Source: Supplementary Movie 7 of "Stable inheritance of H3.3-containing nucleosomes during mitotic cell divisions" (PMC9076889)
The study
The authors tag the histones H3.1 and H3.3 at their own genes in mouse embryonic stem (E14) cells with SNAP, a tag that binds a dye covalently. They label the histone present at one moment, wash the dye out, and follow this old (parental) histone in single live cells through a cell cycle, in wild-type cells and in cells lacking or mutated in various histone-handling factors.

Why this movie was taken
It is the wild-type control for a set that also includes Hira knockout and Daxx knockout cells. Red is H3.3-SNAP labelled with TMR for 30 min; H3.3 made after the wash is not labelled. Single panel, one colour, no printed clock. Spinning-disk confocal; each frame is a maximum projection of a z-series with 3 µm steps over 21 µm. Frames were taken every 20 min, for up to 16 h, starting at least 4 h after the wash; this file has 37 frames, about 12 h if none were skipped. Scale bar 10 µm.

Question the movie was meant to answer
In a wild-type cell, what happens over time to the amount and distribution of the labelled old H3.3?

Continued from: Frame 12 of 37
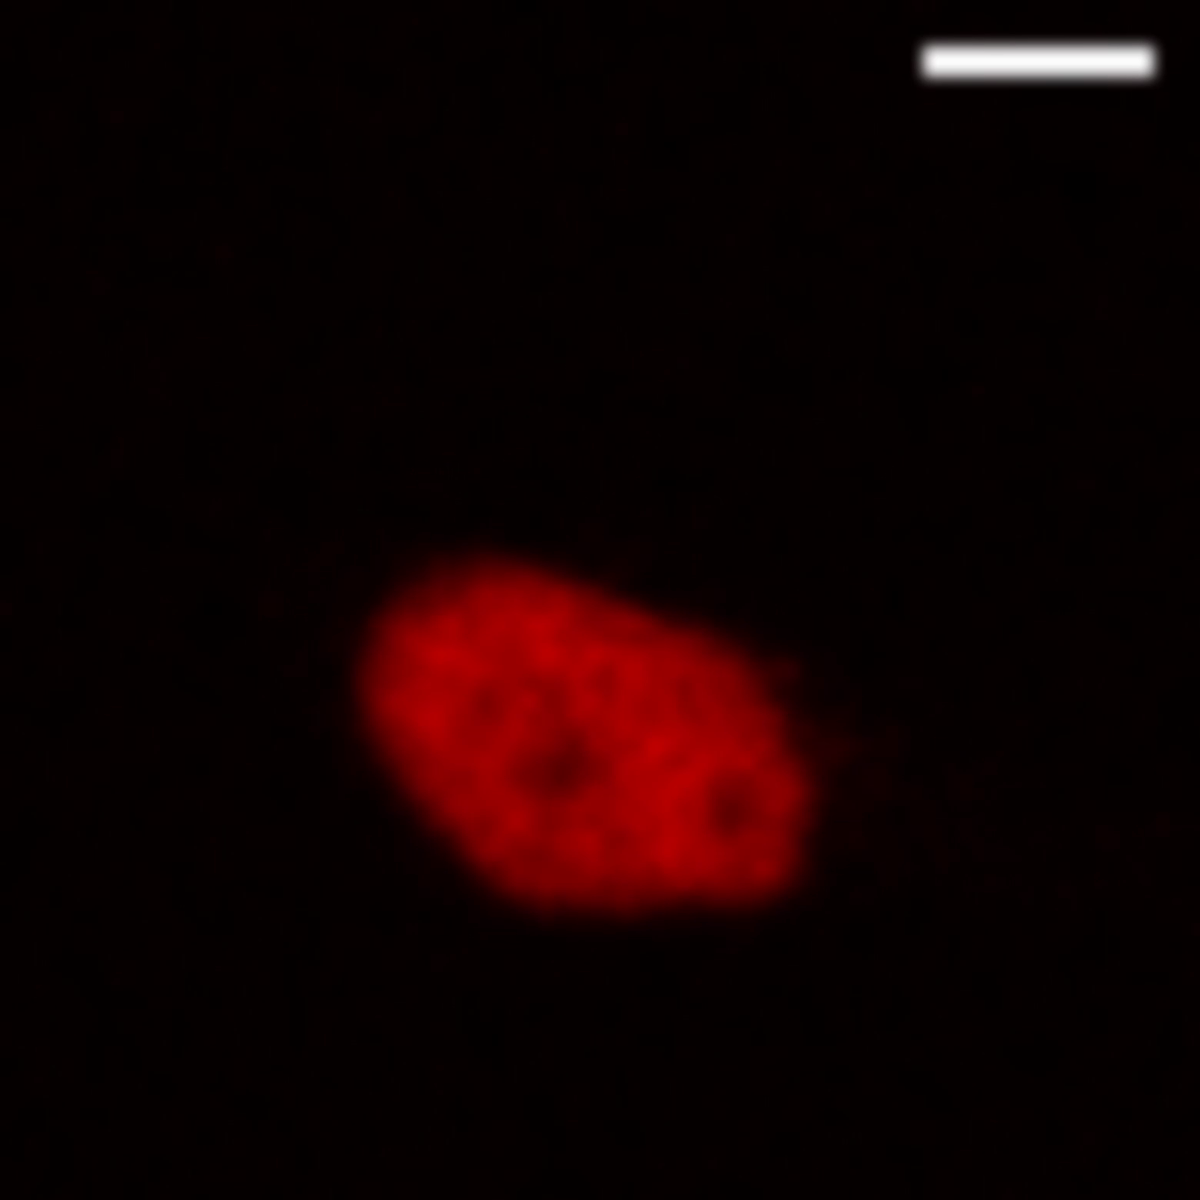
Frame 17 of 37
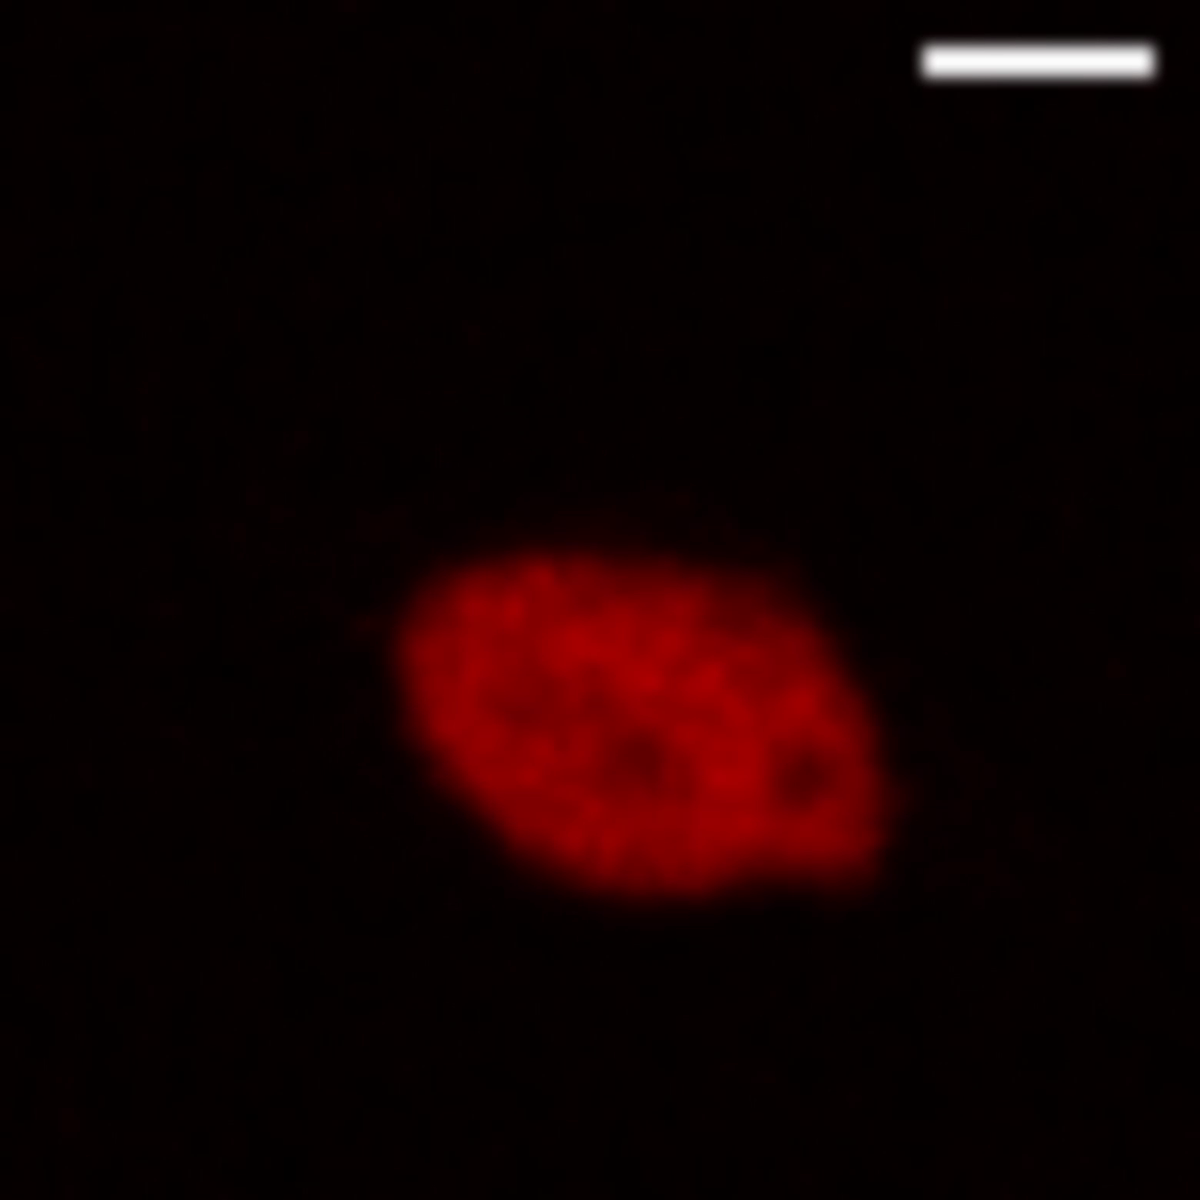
The cell remains in interphase, now about 5 h 20 min into the movie, and still holds all of the old H3.3 that the projection can account for. Its nucleus has been widening: projected area has grown by about 11% since the last note and by nearly 40% since the start. Growth of the nucleus through interphase, flattening, or both could do this. Mouse embryonic stem cells in serum are reported to cycle in 11–14 h with a G1 of only about 2 h [PMC6541595], so replication may well be under way; passing parental H3.3 to sister chromatids would leave the nuclear total unchanged, so this label cannot reveal it.

The nucleus has kept an elongated form, while a shallow dent on one flank filled in and a blunt corner grew beside the outer probable nucleolus. It moved roughly 3 µm, mostly in the last 40 minutes. The nucleoli stayed about 7 µm apart, so internal architecture is holding despite the deformation.

H3.3 brightened between the nucleoli twice but did not stay bright. The label ends about 10% dimmer than it began, which matches the larger area and leaves the projected total level. Dilution over a wider nucleus, not net loss, is therefore the better reading, though thickness and any correction for bleaching remain unknown. No region is selectively emptied.

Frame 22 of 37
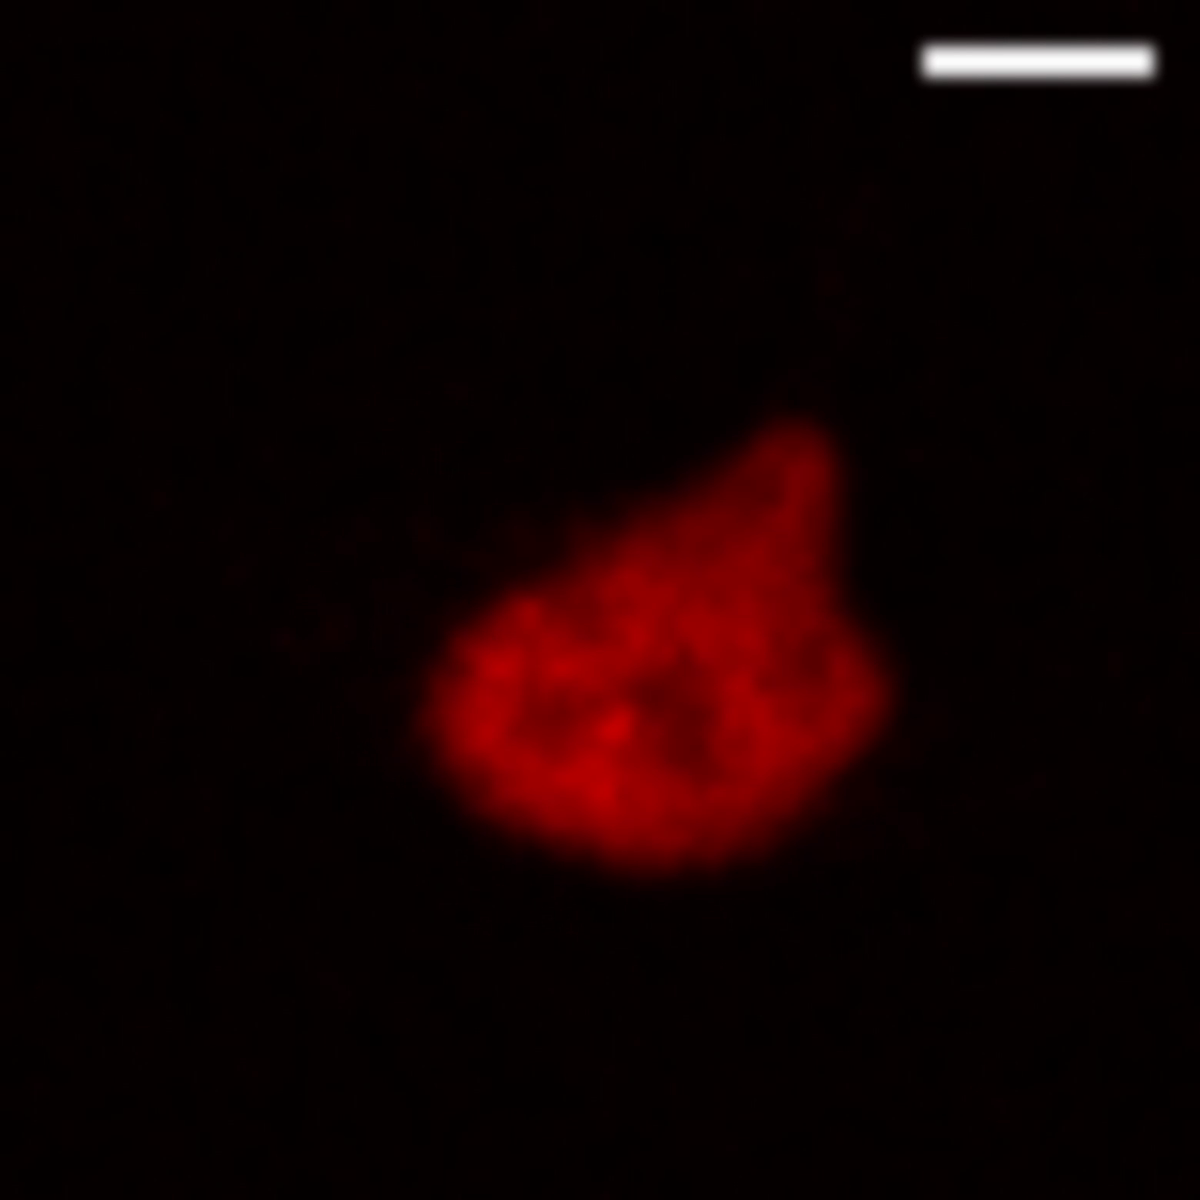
The cell is still in interphase at about 7 h, and its nucleus has just been drawn into a new tapered protrusion. For 80 minutes it stayed a rounded oval with a small corner that varied. Then, within 20 minutes, a lobe reached 6–7 µm from a previously smooth flank. Chromatin continues into the tip, which suggests that the soft nucleus is being pulled, or squeezed into a gap, rather than dividing.

The nuclear interior probably turned at the same time. A third dark area, seen late in this interval and possibly another nucleolus, and the two earlier ones appear to have rotated together by about 25–30°.

Old H3.3 occupies the lobe but is dimmer there, probably because it is thin. As the lobe forms, mean brightness over the whole nucleus falls by about 7% while its projected area rises by a similar fraction, so the total has held. Its texture is coarser, with one bright spot beside the central nucleolus; a single frame cannot separate chromatin compaction or early condensation from overlap.

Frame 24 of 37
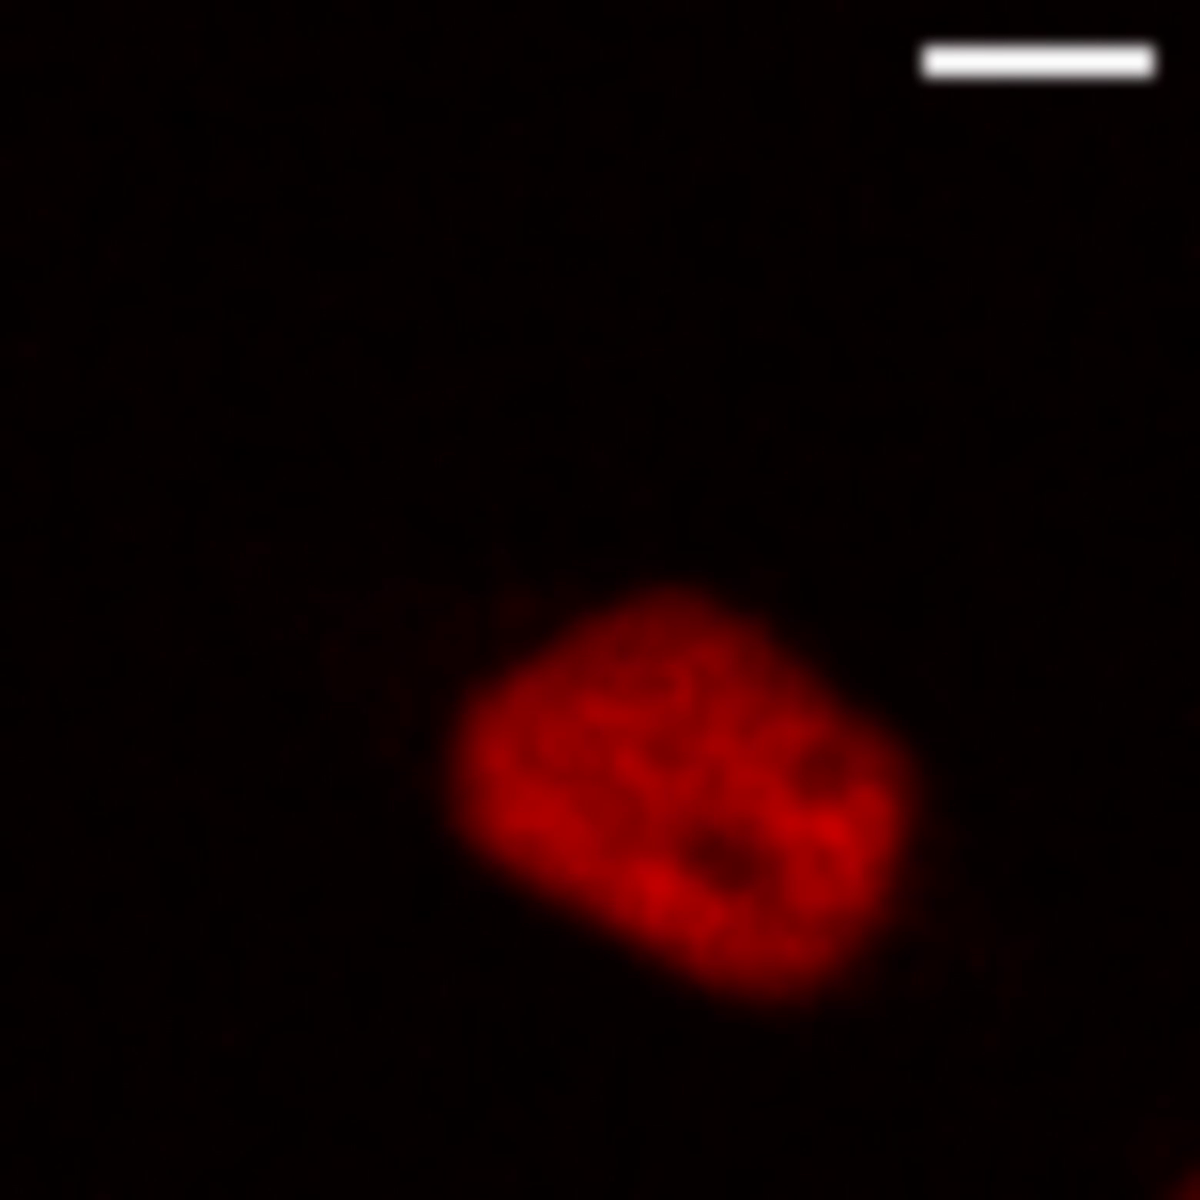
The cell is still in interphase, and its nucleus has drawn the tapered lobe back in. Within 20 minutes the lobe shrinks to a blunt corner, and over 40 minutes the nucleus moves about 5 µm away from that side, ending as an angular oval with a flattened flank. The lobe was therefore a passing deformation rather than the start of migration in that direction. A brief pull or squeeze on a soft nucleus probably made it, though the force is unseen.

Two probable nucleoli stay visible, 6–7 µm apart, while the line between them tilts by roughly 20°, which suggests the interior turned with the moving nucleus. Their persistence argues against late prophase.

Old H3.3 looks smoother at 20 minutes, then patchier and brighter, and the bright spot beside the central nucleolus is lost. The coarser texture noted earlier thus did not progress steadily toward condensation; focus and overlap explain it more easily. No net loss of labelled histone is evident.

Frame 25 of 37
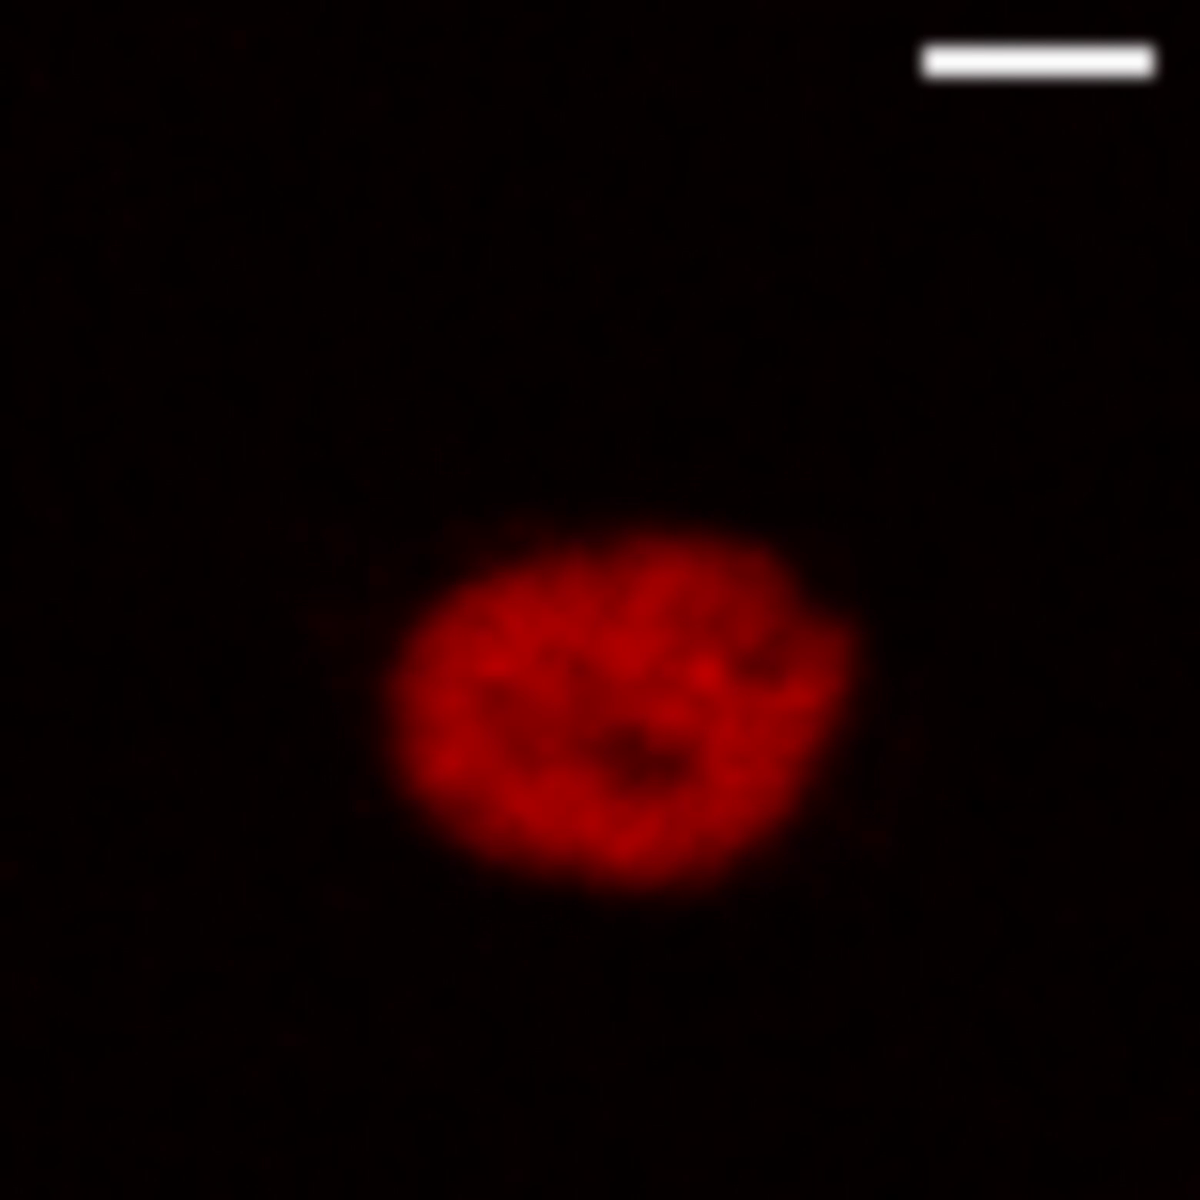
The cell is still in interphase, about 8 h into the movie, and its nucleus is carried 4–5 µm in 20 minutes while being remoulded. Both probable nucleoli travel with it by a similar amount, staying roughly 6 µm apart, and the line between them barely tilts. The flattened flank bulges out into a smooth curve, and a small notch forms beside the outer nucleolus. The soft envelope is thus changing shape around an interior that moves largely as a unit, probably through whole-cell movement or cytoskeletal pull, though neither is visible.

The central nucleolus looks wider and more irregular, but it has done this before and recovered, so overlap in the projection is a likelier cause than disassembly.

Old H3.3 is more evenly spread, with the brightest patches along the flattened flank and near the outer nucleolus toned down and a small bright spot now between the nucleoli. Overall retention looks unchanged, and the patchiness is still not progressing toward condensed chromosomes.

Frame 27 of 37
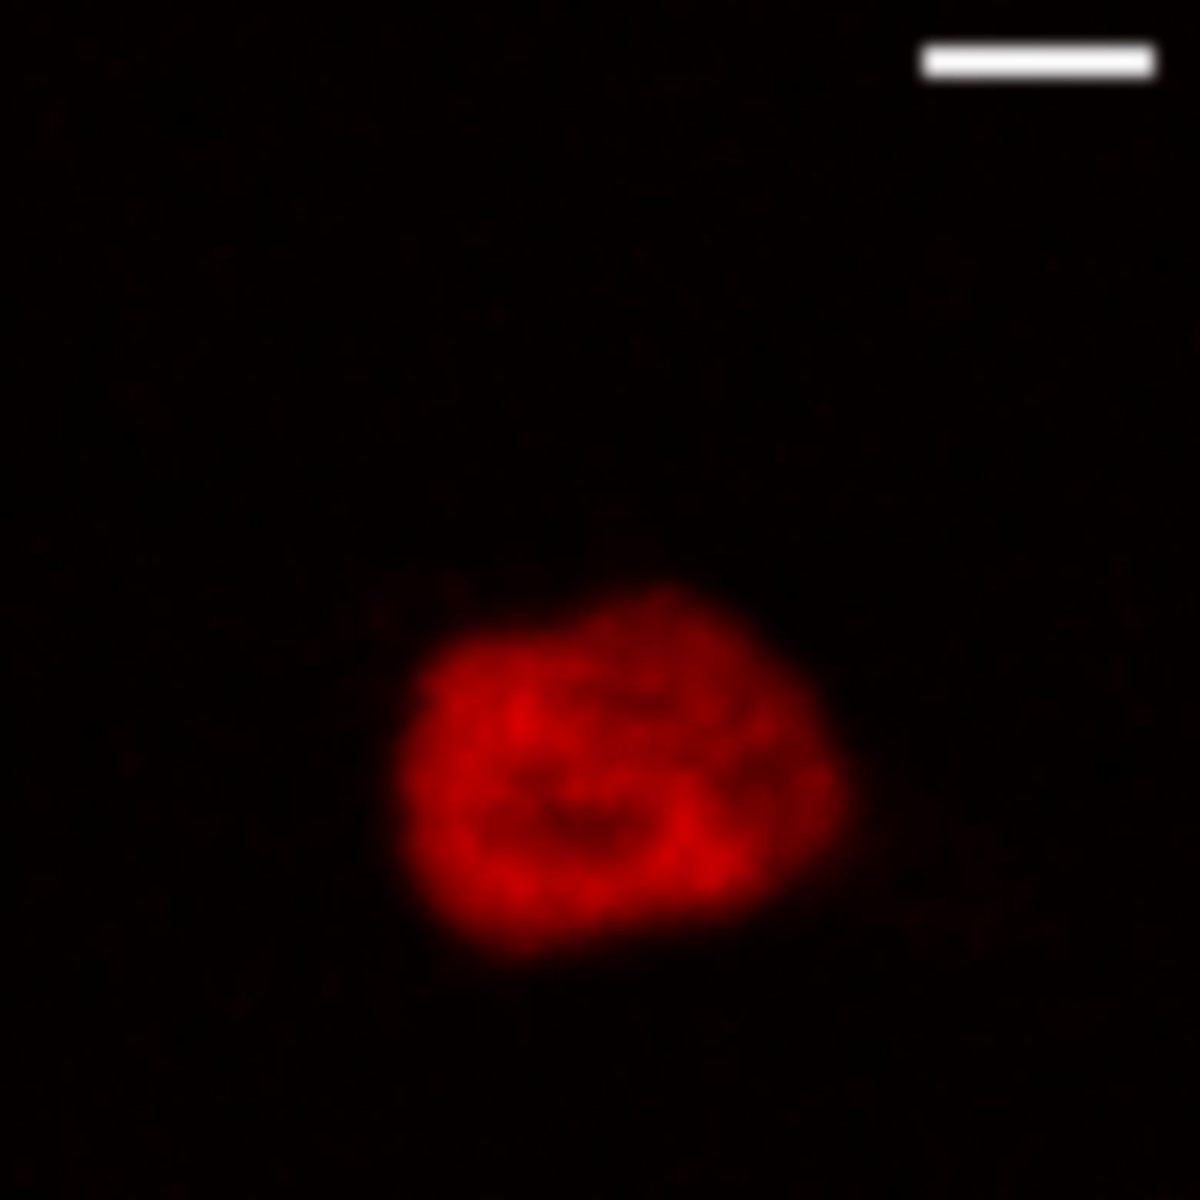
The cell is still in interphase at about 8 h 40 min, and its nucleus is being turned and remoulded again. The notch beside the outer nucleolus closes within 20 minutes as the nucleus stretches to about 22 µm. It then shortens to about 19 by 16 µm, moves 2–3 µm, and gains a shallow dent on another flank. The line between the two probable nucleoli tilts by roughly 25° and their spacing grows from about 6 to 8 µm, so the interior is probably rotating or tilting rather than travelling as one rigid unit, as it did before.

The central nucleolus now lies in a broad, irregular dark zone, perhaps because another dark area lines up with it in the projection.

Old H3.3 brightens around this zone while the half holding the outer nucleolus dims. Since labelled histone cannot be replenished, a thicker or better-focused region explains this more easily than selective eviction. The patchier texture could fit early condensation, but no chromosomes are visible and the nucleoli persist.

